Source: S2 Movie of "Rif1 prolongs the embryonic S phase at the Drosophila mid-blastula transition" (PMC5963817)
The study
The authors use live imaging and genetics in Drosophila melanogaster embryos to ask whether the protein Rif1 takes part in controlling DNA replication timing and S phase length around the mid-blastula transition. These early nuclear cycles have no G1.

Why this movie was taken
To follow Rif1 at high frame rate through the cell cycle in otherwise unmanipulated embryos. Green is Rif1-GFP (EGFP added to the endogenous gene); magenta is His2Av-RFP, a histone that marks chromatin. Spinning disk confocal, 100× oil objective, one frame every 20 s; images are probably z-stack projections. Cycles 12, 13 and 14 were filmed in different embryos, because this protocol bleaches the fluorophores, and are joined in one file; the cycle 14 part stops in mid S phase. The printed clock (hours:minutes:seconds) probably restarts with each part: it reads 0 in the first frame and 35:55 in the last. Printed scale bar 4.10 µm, which looks small for these nuclei and may be wrong.

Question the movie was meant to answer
Where is Rif1 relative to the chromatin, and how does its distribution change over time within each cycle and between cycles?

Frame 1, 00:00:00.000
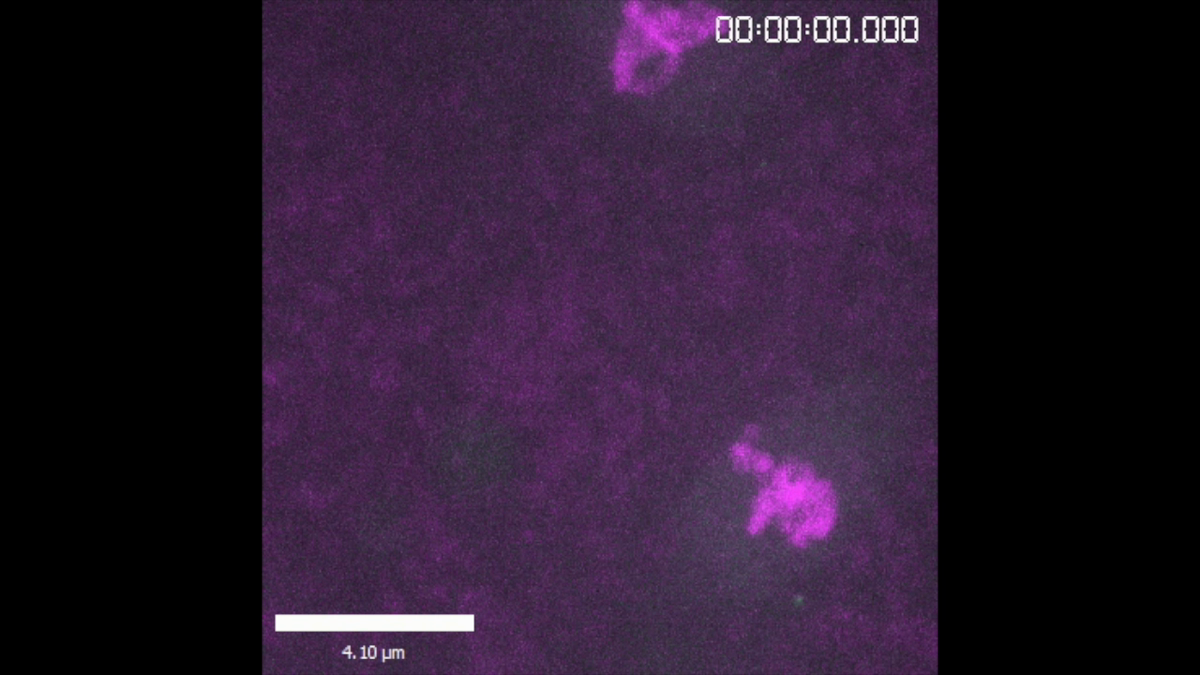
This is a syncytial Drosophila embryo, in which nuclei share one cytoplasm just under the surface and divide almost synchronously on maternally supplied proteins. With no G1, each nucleus goes from mitosis straight into S phase. Early S phases last only minutes because the whole genome replicates nearly at once. They lengthen modestly through cycles 11 to 13, as satellite DNA in heterochromatin begins to be delayed briefly, then sharply in cycle 14, when that delay becomes long (PMC9245680). In yeast and mammalian cells, Rif1 delays origin firing by recruiting PP1, which opposes the kinases that activate origins. The movie therefore asks when Rif1 sits on chromatin, on which parts, and for how long, in each cycle.

The two nuclei in view are in mitosis, probably the division leading into cycle 12. Their His2Av-marked chromatin is compacted into dense masses with projecting arms, as expected around prometaphase or metaphase, though one frame cannot fix the exact stage. Rif1-GFP is not clearly enriched on these chromosomes, where its signal is only about a tenth above the immediate surroundings; a spindle-shaped haze around them is clearly brighter than the distant cytoplasm, probably Rif1 dispersed in the spindle region. Rif1 thus appears to be largely off mitotic chromosomes, although a small bound pool could go undetected. The diffuse His2Av signal between them probably includes the maternal stockpile of unincorporated histone.

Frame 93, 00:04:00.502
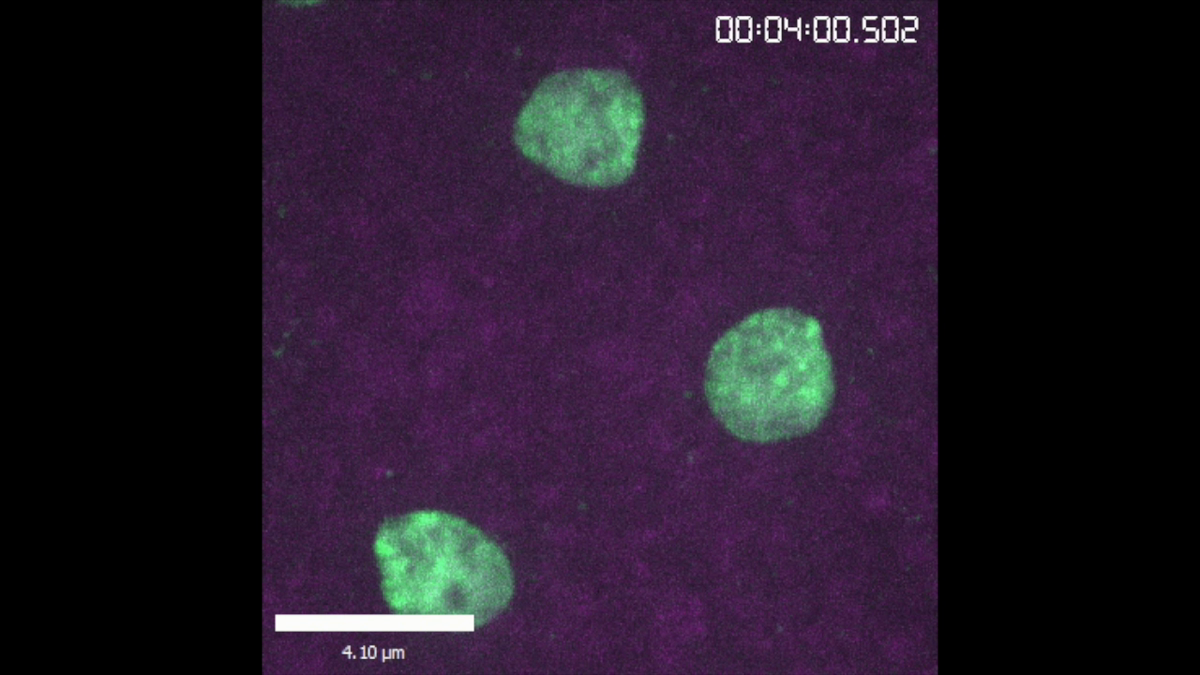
The nuclei finish mitosis, and Rif1 floods back into the daughters as S phase presumably begins. Sister chromatids begin pulling apart by 0:40, placing the opening frame close to metaphase. They are well separated by 1:20, with arms trailing behind the poles, while Rif1 is still only a haze along the spindle. By 2:00 Rif1 faintly outlines the chromatin of each daughter, about 80 s after anaphase starts; by 2:40 it marks the daughters clearly, and by 3:20 it is strong. A rise this fast must draw mainly on existing protein, since new GFP could not be made and mature in time. Falling Cdk1 activity, dephosphorylation of Rif1 and import through the rebuilt envelope probably act together.

His2Av dims as chromatin decondenses into rounded nuclei. Rif1 then concentrates in patches and foci, suggesting chromatin binding beyond simple import. In the two sisters, the brightest edges at 3:20 face away from each other, toward the former poles. Centromeres lead there in anaphase, so these patches are probably pericentromeric satellite heterochromatin, though no marker confirms it.

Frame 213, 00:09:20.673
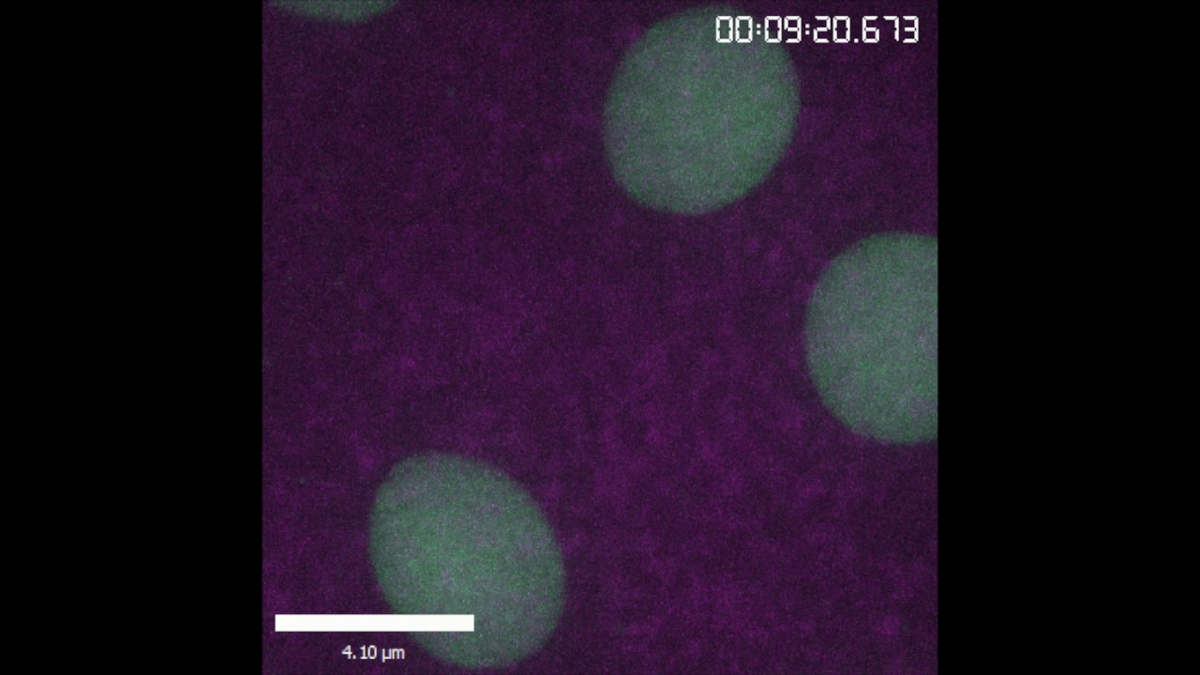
Rif1 lets go of chromatin early in this short interphase but stays inside the nucleus. At 4:40 each nucleus still holds discrete Rif1 foci; by 5:40 only a few remain, and by 6:40 Rif1 is almost uniform. Its sharp boundary with the cytoplasm indicates an intact envelope, so the foci disappear by release or dispersal within the nucleus, not by wholesale export. Bleaching alone would not erase foci this selectively.

Rising kinase activity, from Cdk1 or the origin-activating kinase Cdc7, probably phosphorylates Rif1 and frees it together with PP1. That would let the satellites fire with little delay, though replication itself is unmarked here.

The nuclei then keep swelling, reaching about one and a half times their 4:00 diameter as import and probably DNA content increase. Rif1 dims steadily, consistent with dilution plus bleaching, so degradation cannot be inferred. His2Av stays diffuse, with no chromosome condensation yet at 9:20.

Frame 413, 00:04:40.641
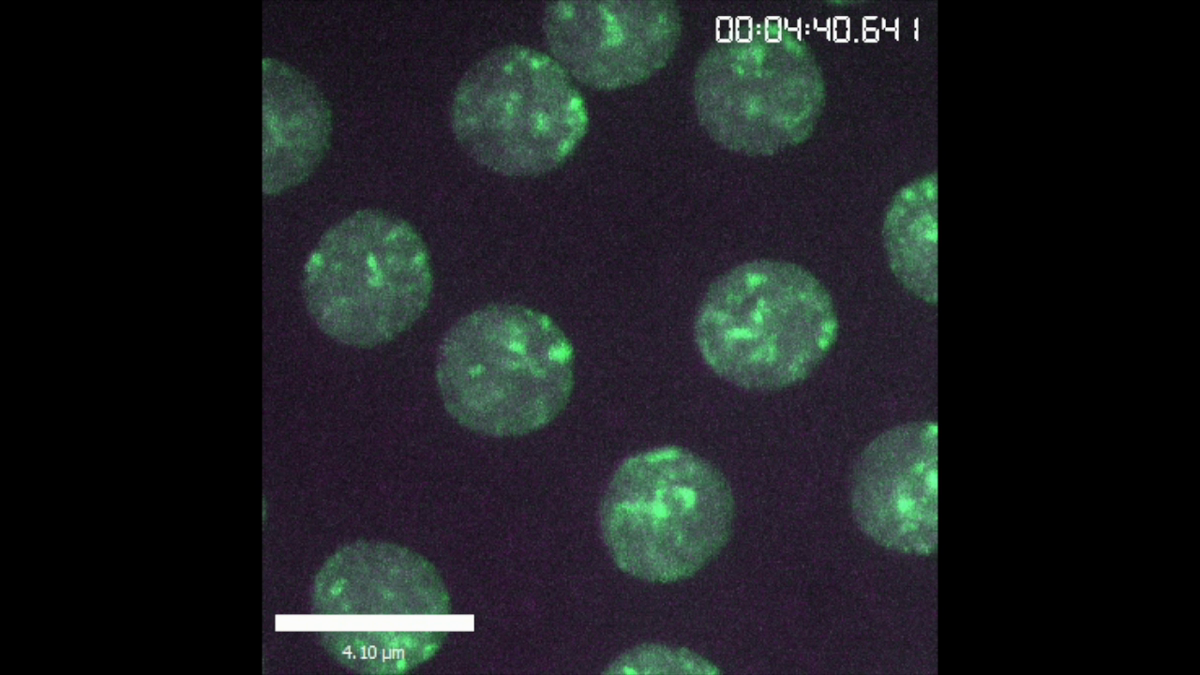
The cycle 12 nuclei enter mitosis with Rif1 already off the chromatin. His2Av condenses into threads between about 10:40 and 11:20 while Rif1 is still held inside a sharp nuclear boundary, four to five minutes after its last foci dispersed. From about 12:00 the nuclear signal falls and the surrounding cytoplasm brightens, so Rif1 leaks out, probably as the envelope becomes permeable; by 12:40 only a faint haze surrounds the condensed chromosomes.

The film then switches to a cycle 13 embryo, with more, smaller nuclei, and the same loading sequence repeats. Separating anaphase chromosomes carry no clear Rif1 at 0:20, but it appears on them by 1:20 and fills the daughters by 2:00. In one sister pair, trailing chromatin tips point toward each other and Rif1 is displaced to the opposite, poleward sides, supporting the pericentromeric reading.

Broad patches at 3:20 resolve by 4:40 into compact foci over a dimmer nucleoplasm. Rif1 probably leaves most chromatin first and persists on satellites, although compaction of these domains could contribute. Aligned by anaphase, this matches roughly 5:20 to 5:40 in cycle 12, when few foci remained; satellites may therefore hold Rif1 longer now, delaying their replication.

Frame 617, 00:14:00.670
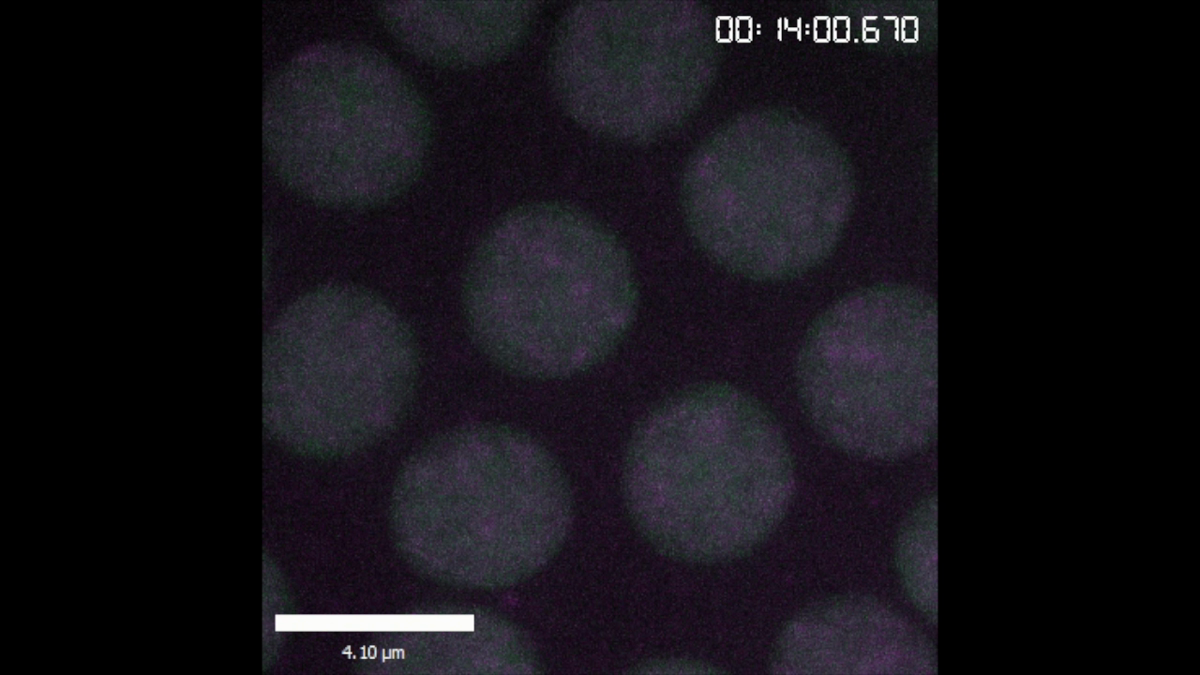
Rif1 now stays on a few chromatin domains much longer than in cycle 12, then leaves them one by one. By 6:20 each nucleus holds compact, bright foci over a dim nucleoplasm. These thin out through 8:00 and 9:20, and only weak ones remain at 11:00; a few nuclei still show a faint focus at 12:20 to 12:40, and none is convincing by 13:20. Aligned by anaphase, that is seven to eight minutes later than in cycle 12, strengthening the earlier suggestion of prolonged retention.

Neighbouring foci in one nucleus fade at different times, and neighbouring nuclei clear by different times, which argues for local release, perhaps satellite by satellite, rather than one nucleus-wide switch. In other work, different Rif1 foci disperse at distinct times in cycle 14, each just before its satellite replicates (PMC9245680). A slower rise in Cdk1 or Cdc7 activity probably lengthens retention here. Diffuse Rif1 remains nuclear after the foci vanish, so bleaching alone cannot explain their loss.

The nuclei enlarge, mostly before 9:20, and at 14:00 remain round, without clear chromosome condensation. The Rif1-free minutes before mitosis could let the last satellites replicate.

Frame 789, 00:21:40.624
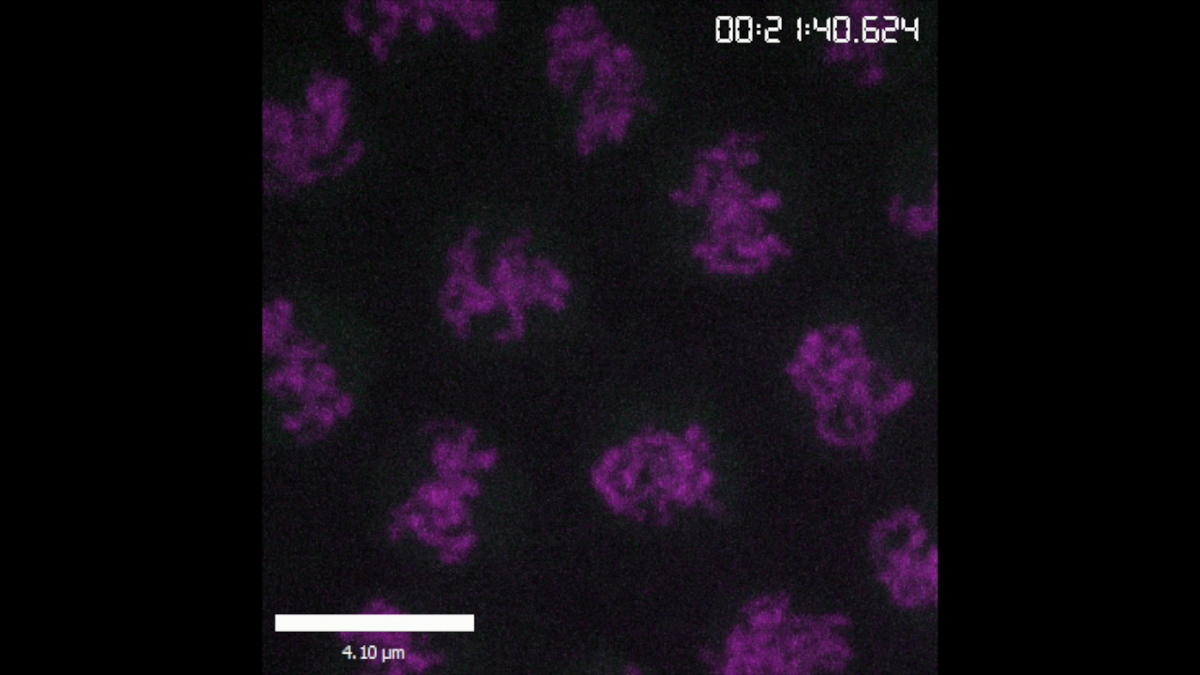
The cycle 13 nuclei spend several more minutes in interphase without detectable Rif1 foci, then enter mitosis quickly and nearly together. Through 17:40 Rif1 stays diffuse and no foci return. His2Av becomes gradually clumpier from about 16:40, granular by 19:20, and by 20:20 chromatin has condensed into threads in every nucleus. Rif1 fills the chromatin-poor space beside them within a still sharp nuclear boundary, so it leaves chromatin well before the nuclear compartment opens. From about 20:40 the cytoplasmic signal rises as the nuclear one falls. By 21:40 the boundary is blurred, Rif1 persists as a faint round haze around the chromosomes, and irregular masses with projecting arms suggest prometaphase.

That exchange shows Rif1 leaking out, probably through a permeabilised envelope, although bleaching or degradation could also lower it. Foci vanish six to seven minutes before clear condensation, against four to five in cycle 12, so release is not simply part of mitotic entry. This fits satellites finishing replication after release, with the Chk1 checkpoint, known from other work to delay Cdk1 in cycle 13, probably holding off mitosis meanwhile.

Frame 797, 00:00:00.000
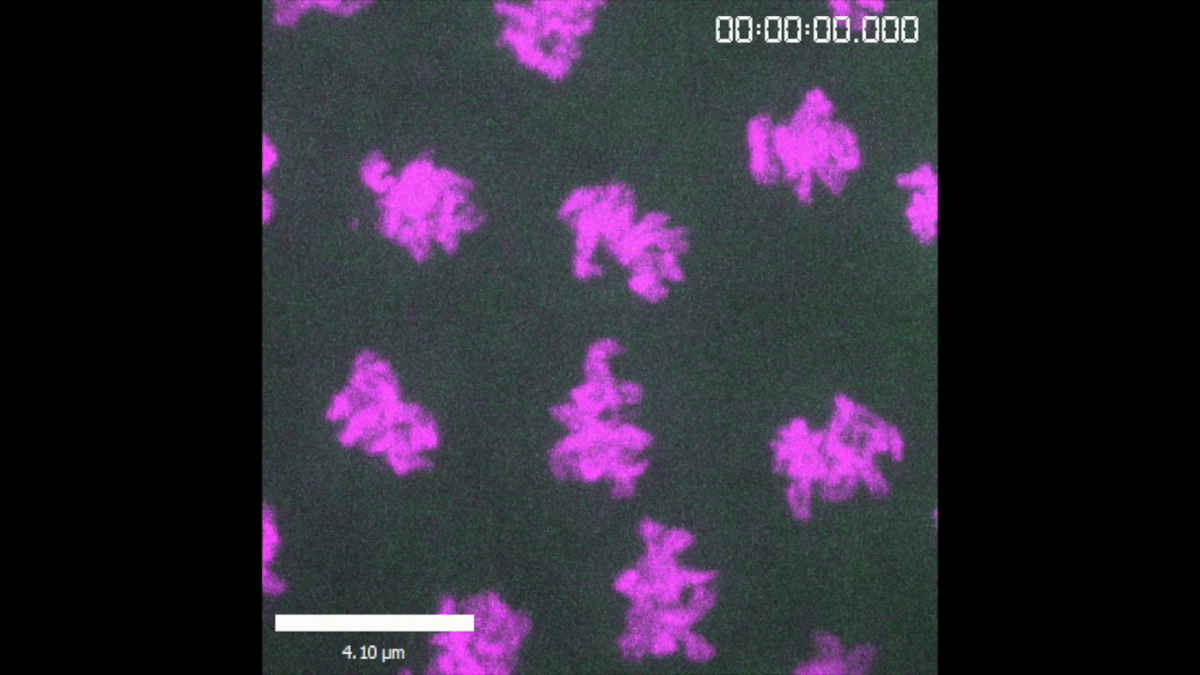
The record moves to a different embryo, whose nuclei are probably in the mitosis that ends cycle 13 and leads into cycle 14; their spacing resembles that of the cycle 13 nuclei, as expected before they divide. Their His2Av-marked chromosomes form compact, often elongated masses with short, thick arms, suggesting late prometaphase or metaphase, just ahead of anaphase.

Rif1 is again largely off these chromosomes, as in both divisions filmed before. The Rif1 channel shows only a faint trace on them, about a tenth above the adjacent cytoplasm; as His2Av is very bright there, this could be spillover, although a small bound pool is possible. A nearly even signal fills the surrounding cytoplasm, perhaps a dispersed pool ready for reloading, though autofluorescence could account for some of it. The stronger signal overall reflects a fresh, unbleached embryo and cannot be read as more Rif1 or histone.

In other work, Cdk1 activity is abruptly down-regulated in cycle 14 (PMC9245680). If kinase activity evicts Rif1, its satellite foci should now persist far longer than in cycle 13.

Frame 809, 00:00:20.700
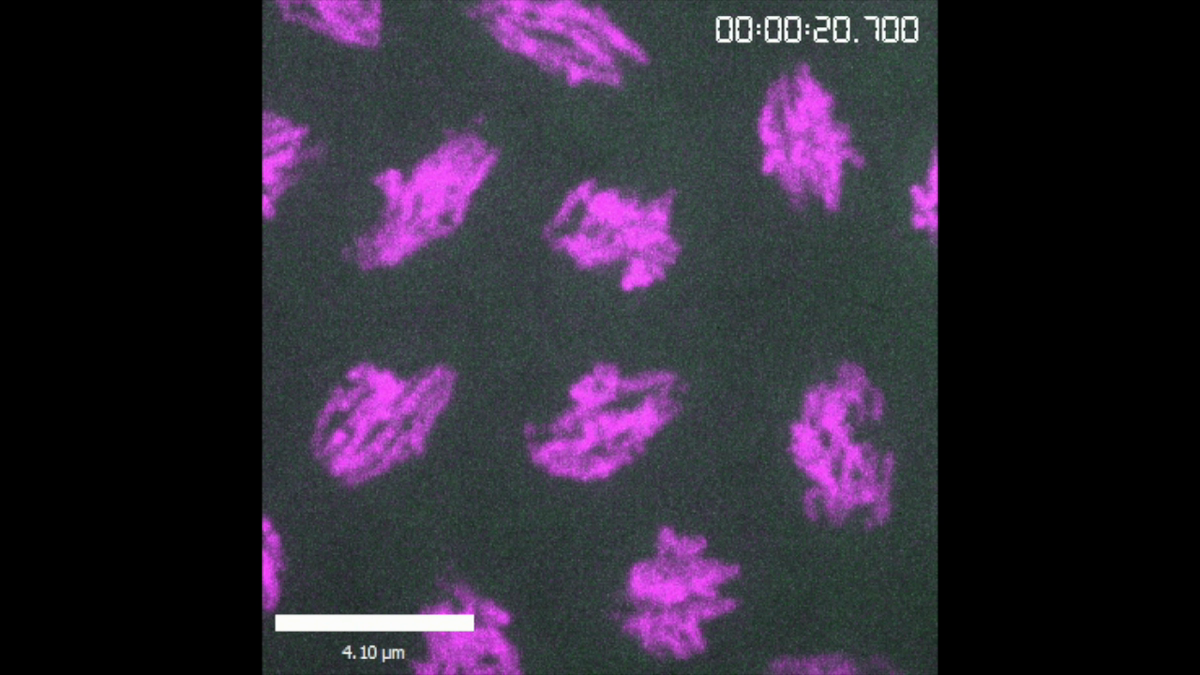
The nuclei start the anaphase that leads into cycle 14, and Rif1 is still not clearly enriched on their chromosomes. Within about 20 s, most of the compact His2Av-marked masses have drawn out into parallel strands. In several nuclei the strands run across the long axis of the former plate, as expected when spindle microtubules pull sister centromeres poleward and the arms trail behind. This supports metaphase for the previous frame. Underneath, the APC/C has probably triggered securin destruction, freeing separase to cut cohesin.

A few nuclei remain more compact than their neighbours, so anaphase onset probably differs by seconds across the shared cytoplasm, although spindle tilt could also make some look less stretched.

Cdk1 activity is presumably already falling, yet the Rif1 signal remains a nearly even haze, only slightly stronger around the chromosomes, as before anaphase. In the earlier cycles Rif1 likewise returned only after the sisters were well separated, so starting anaphase is not enough for visible reloading. This moment gives a reference for timing Rif1 retention in cycle 14.

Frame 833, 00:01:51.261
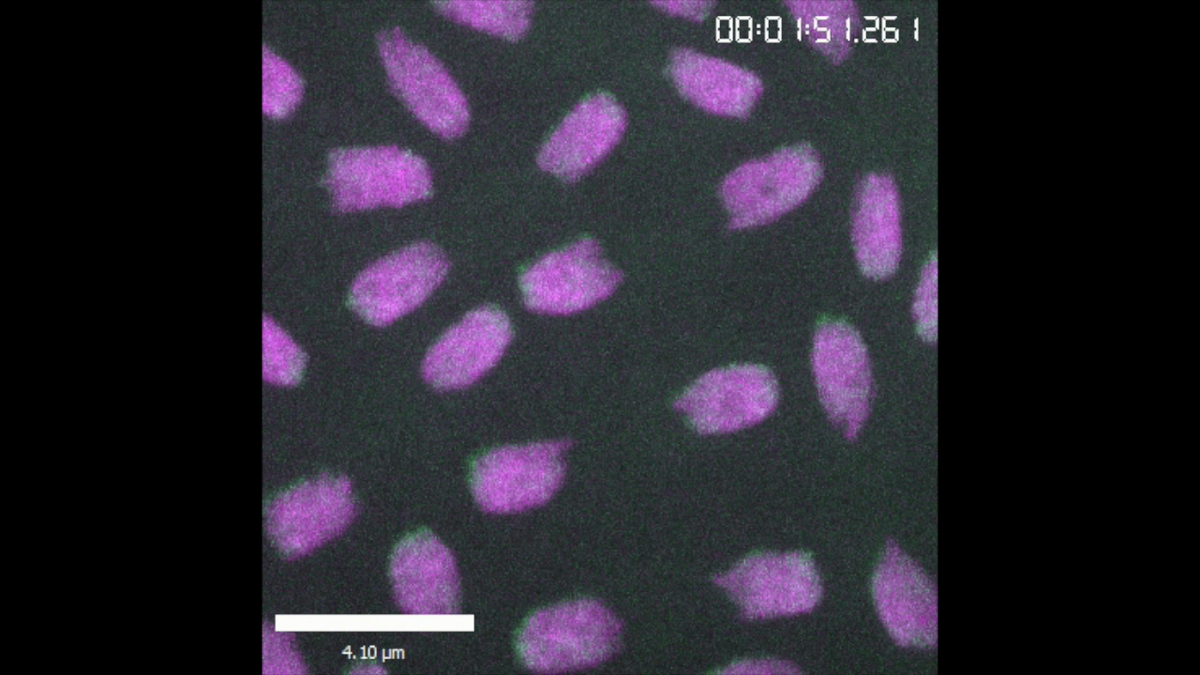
Sister chromosome sets finish separating, and Rif1 begins to load while they are still telophase-compact. Within about 30 s the sets are well apart, with arms trailing. At least two pairs remain joined by thin His2Av-marked threads, probably the longest arms or sister DNA that topoisomerase II has yet to untangle. The threads are gone by 1:10 without lasting bridges, and the arms then draw into smooth ovals.

Rif1 rises slightly on the sets at 1:10, is clear by 1:30 and roughly doubles again by 1:51, in nearly all daughters together, as expected from a shared drop in Cdk1 activity. The nuclei have barely swollen, so Rif1 probably binds chromatin at once rather than merely filling an expanding nucleus, although no envelope marker separates binding from early import. In three pairs whose sisters can be matched, Rif1 lies toward the poleward ends in most daughters, again consistent with pericentromeric satellites, though other pairs are unclear and channels shift between exposures. Loading starts about a minute after anaphase is under way, little different from cycles 12 and 13 at 20 s sampling.

